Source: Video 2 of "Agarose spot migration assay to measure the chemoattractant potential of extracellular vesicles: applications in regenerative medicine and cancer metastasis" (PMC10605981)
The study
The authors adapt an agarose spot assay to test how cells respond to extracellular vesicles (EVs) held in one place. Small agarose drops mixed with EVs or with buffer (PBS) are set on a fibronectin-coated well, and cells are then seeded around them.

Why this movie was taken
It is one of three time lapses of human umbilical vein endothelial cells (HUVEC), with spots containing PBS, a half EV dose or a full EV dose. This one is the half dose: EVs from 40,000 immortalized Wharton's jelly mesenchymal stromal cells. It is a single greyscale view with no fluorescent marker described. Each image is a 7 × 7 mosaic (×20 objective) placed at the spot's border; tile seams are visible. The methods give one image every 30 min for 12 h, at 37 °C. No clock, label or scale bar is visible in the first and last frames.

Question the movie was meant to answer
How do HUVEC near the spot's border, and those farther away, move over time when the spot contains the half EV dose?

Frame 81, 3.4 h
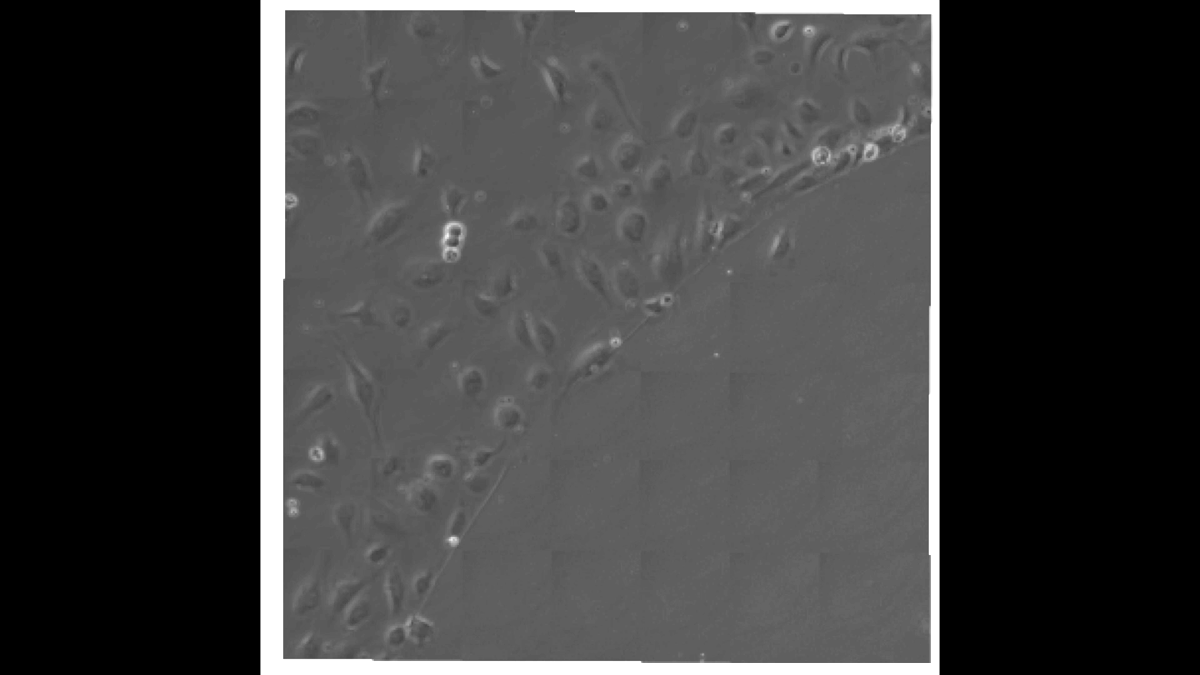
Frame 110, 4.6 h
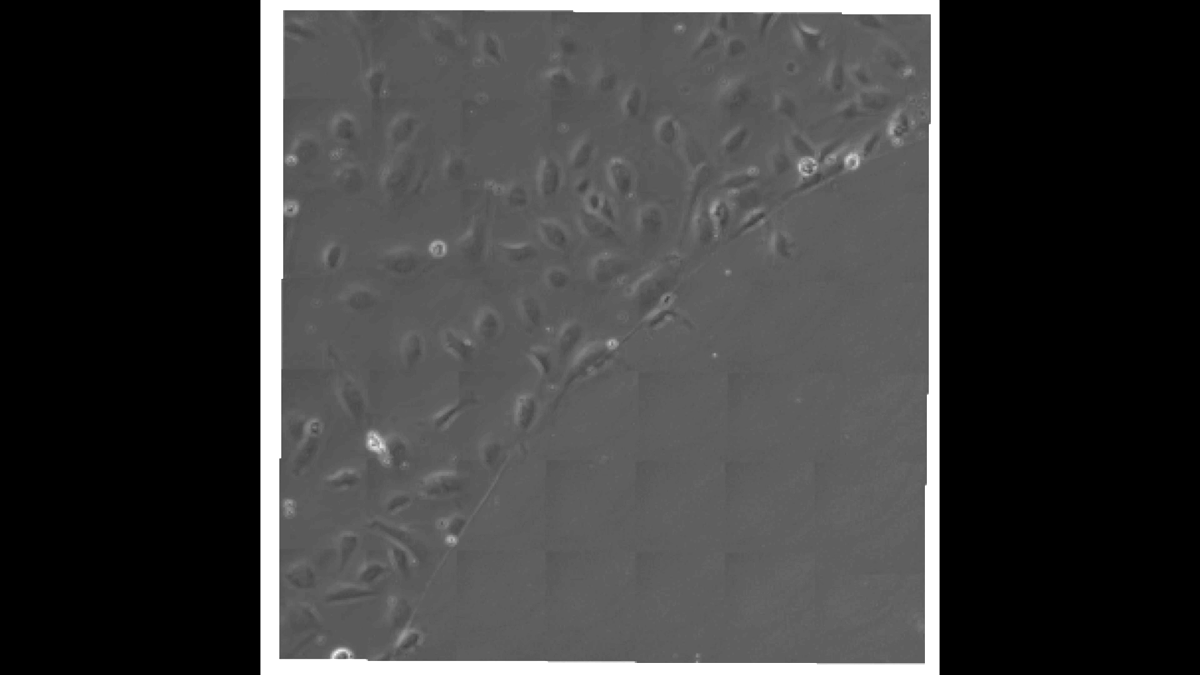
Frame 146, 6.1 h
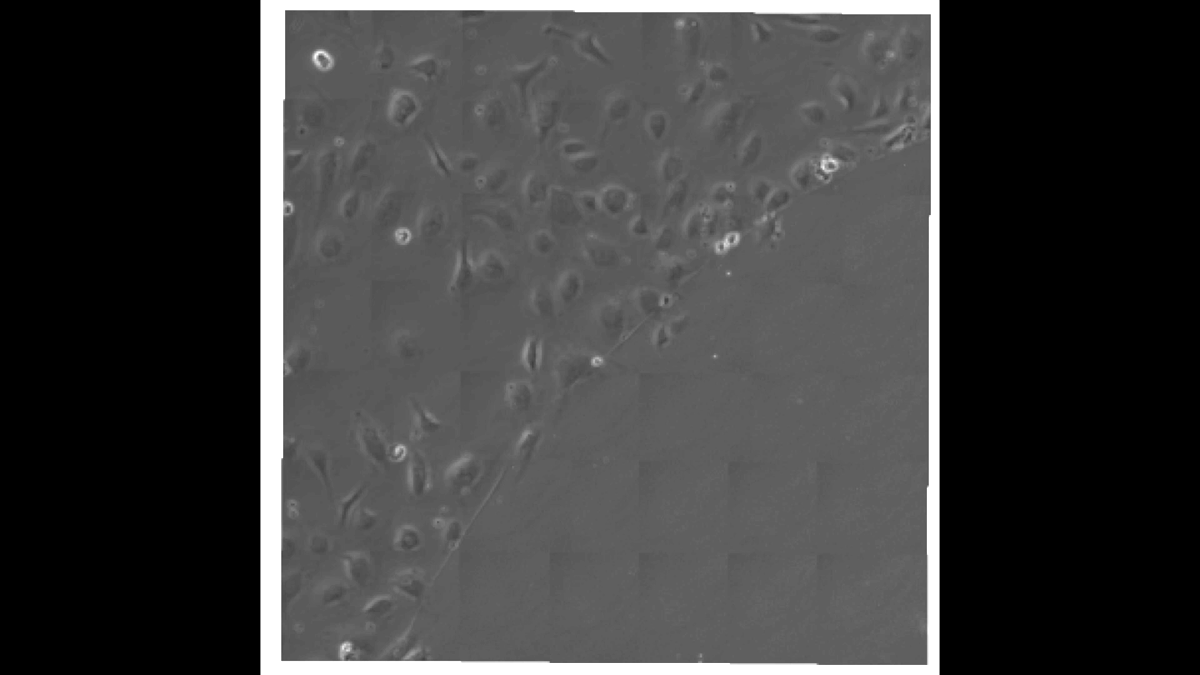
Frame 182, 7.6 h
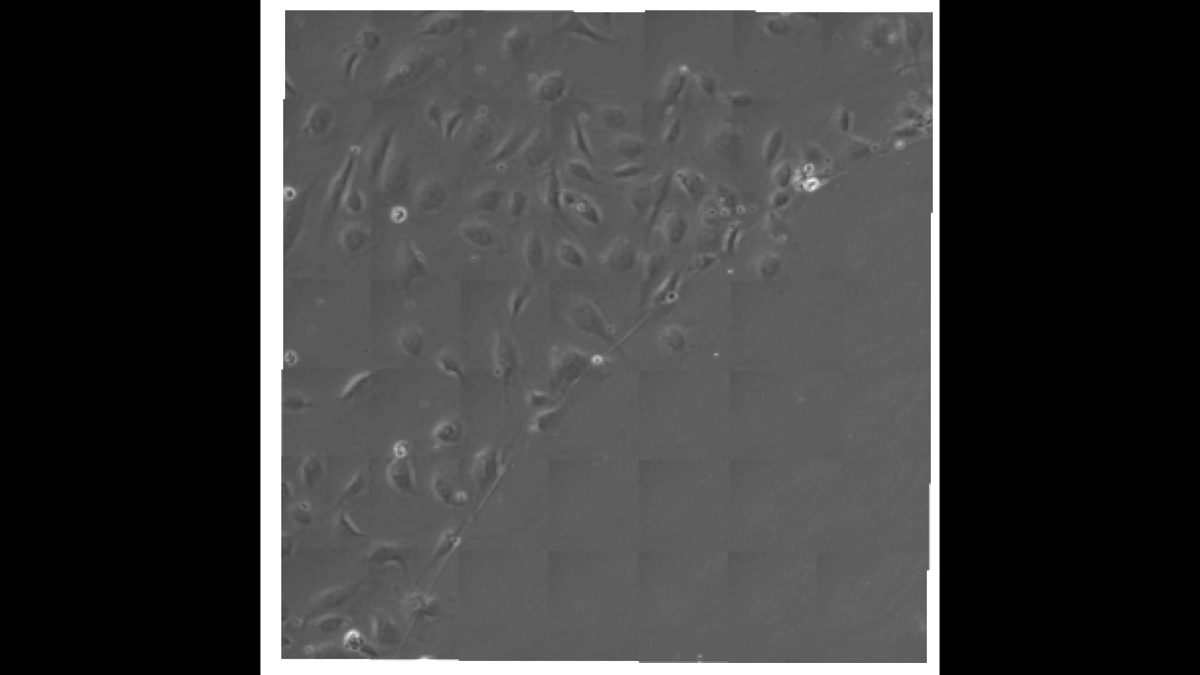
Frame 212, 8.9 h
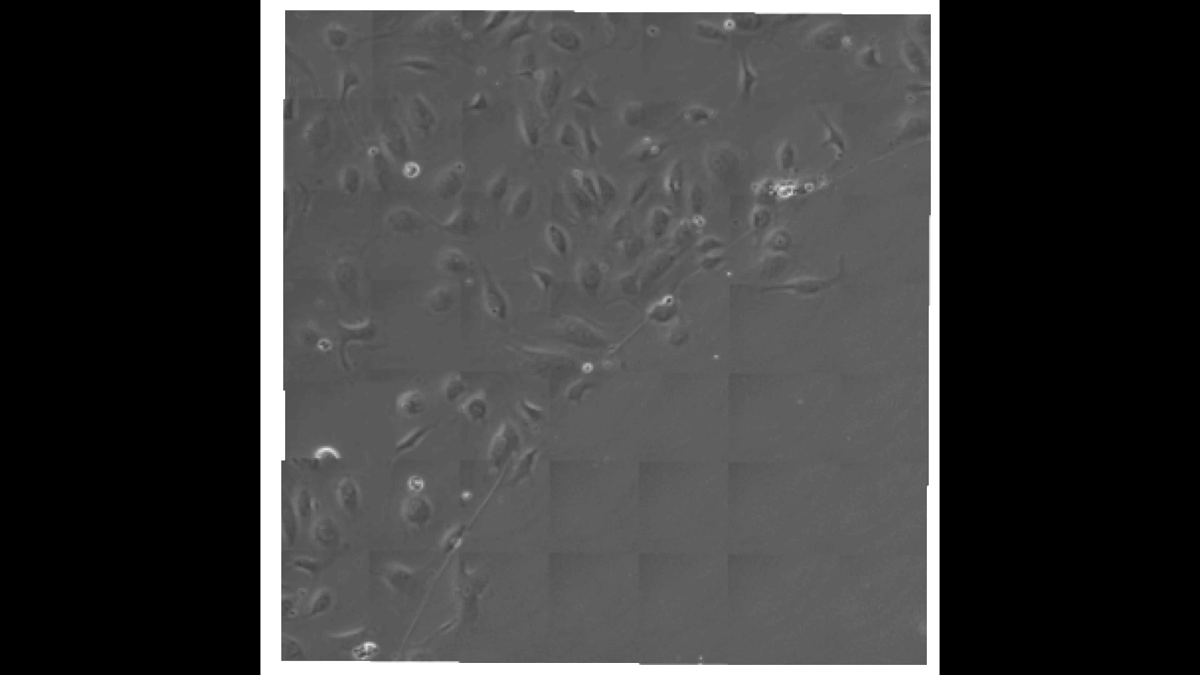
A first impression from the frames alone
A rounded, unspread cell travels several cell lengths, away from the spot. Seen: one bright round body stays nearly in place until about 4.8 h, then shifts gradually in one general direction, away from the border, by roughly four to five cell lengths by 12.0 h. It never clearly flattens. The notes call it poorly attached or dying, but neither explains sustained travel. A particle inside the spot stays put and another bright body moves toward the rim, so stage drift is unlikely. Inference: it is carried by flat crawling neighbours, or it moves in a low-adhesion, amoeboid way.

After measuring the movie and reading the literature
A round, unspread body towed by a cell
In one movie, one round body that never flattens moves several cell lengths while stuck close behind a single crawling blood-vessel cell, so its journey needs no movement of its own.

The first reader saw a round, unspread body travel several cell lengths away from an EV spot, and guessed that it was carried or amoeboid. The travel is real, for this one body. The movie contains 40 distinct images, and the body is recognisable in all 40 without ever flattening. It is present from frame 1, so it is not a product of the division seen beside it at 3.4 h. It holds its place to about image 15, then moves up and left, for a net 163 px, roughly four to five flat-cell lengths. An in-spot speck does not share this apart from occasional stitching jumps.

What moves it? Whether it is dead, and whether it is physically attached, cannot be tested here. What can be tested is whether it keeps company with one cell. In images 16-39 one nucleus stays 20.7 +/- 4.0 px away. Because I had picked that cell by eye, I searched blind over detected nuclei; the search chose the same cell in every image, and 0 of 620 translated copies of the trajectory did as well, nor any of 300 in each of three further settings. The cell is in front and the body behind in 18 of 20 windows, and in 10 of 10 from image 26 on. Being dragged explains this best; active following by the body is a weaker rival.

Before image 16 the case is open. The partner test does no better than chance there, and the cell leads in only 3 of 11 windows. One cell can be followed as a chain through images 1-39, but at the strictest detection threshold the chain breaks. An early hand-over is possible. Optical flow failed its own positive control.

Towing was not shown to repeat. Round bodies sit on or beside flat cells in the PBS and full-dose movies, but the same test did not single out one carrier for either. Nothing here speaks for or against an EV effect.

The paper does not mention such bodies in the passages and figures read. The kind of behaviour is known: crawling amoebae drag adherent particles (PMC6364505), and astrocytes gather and hold corpses before engulfing them (PMC3312890). So this is an ordinary single case, useful mainly as a caution that a hand-tracked round body may report a neighbour's path. Separately, Videos 1 and 2 contain 40 images where the Methods imply 25, so their time axes deserve checking.

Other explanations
1. Own amoeboid motion of a poorly attached cell (about 7%), including active following of the leading cell. For: it stays round, its internal mark changes, and following would also keep it behind the cell. Against: it hardly moves before image 15 and then keeps a nearly fixed distance to one cell.
2. Hand-over between carriers before image 16 (about 30% for that early phase; not needed later). For: images 1-15 do not single out a partner, and a dividing cell and another cell touch the body at images 10-14. Against: one gap-free nucleus chain fits all 39 images at two of three thresholds and can be followed by eye in images 13-30.
3. Hand-over during images 16-39 (about 4%). Against: the blind chain.
4. Stage or stitch drift: adds jitter; rejected as the cause of the net shift.
5. Different bodies in succession: rejected.
6. Engulfed corpse: a sub-case of carriage, cannot be told apart here.
7. EV effect or repulsion from the spot: untested, n = 1 body. The direction is that of its partner cell.

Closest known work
Nearest opened: PMC6364505 (keyword passages). Crawling Dictyostelium pick up microparticles by unspecific adhesion and drag them along; 24 of 44 contacts led to attachment. Same: cargo dragged by a crawling cell. Differs: amoeba and inert beads, not a HUVEC with a cell-like body.
PMC3312890 (opened, keyword passages): astrocyte processes adhere to dead cells in time-lapse and gather them to the cell body; many stay attached and are engulfed only later. Differs: those astrocytes do not migrate.
PMC5712531 (search abstract only): endothelial cells, among others, can engulf apoptotic cells.
PMC3728300 (search abstract only): tethering of apoptotic cells precedes engulfment.
Left as new: only the cell type and one long-lasting example. No paper on HUVEC towing a round body was found in 7 searches.

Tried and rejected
Results against or without use:
- Partner test on the PBS and full-dose bodies: no clear single carrier, so repetition of towing is not claimed.
- Partner test on images 1-15 here: fails. Leading-cell test on images 1-15: 3 of 11.
- Strictest nucleus threshold: no gap-free chain for images 1-39 or 16-39.
- Dense optical flow around the body: near-zero flow even where the neighbour visibly moves with it; fails its positive control, discarded.
- Threshold detection of round bodies: missed the known body and found none in PBS; counts not used.
- Template tracks of a second and third body here: lose their target; no net displacement given.
- Pair persistence (0 of 15 ordinary cell pairs stay within 48 px for 24 images): open to selection bias, replaced by the blind test.
- Scale bars: the 100 um bar of Fig. 2E would make the mosaic narrower than some distances plotted in Fig. 2B, so sizes are in pixels.

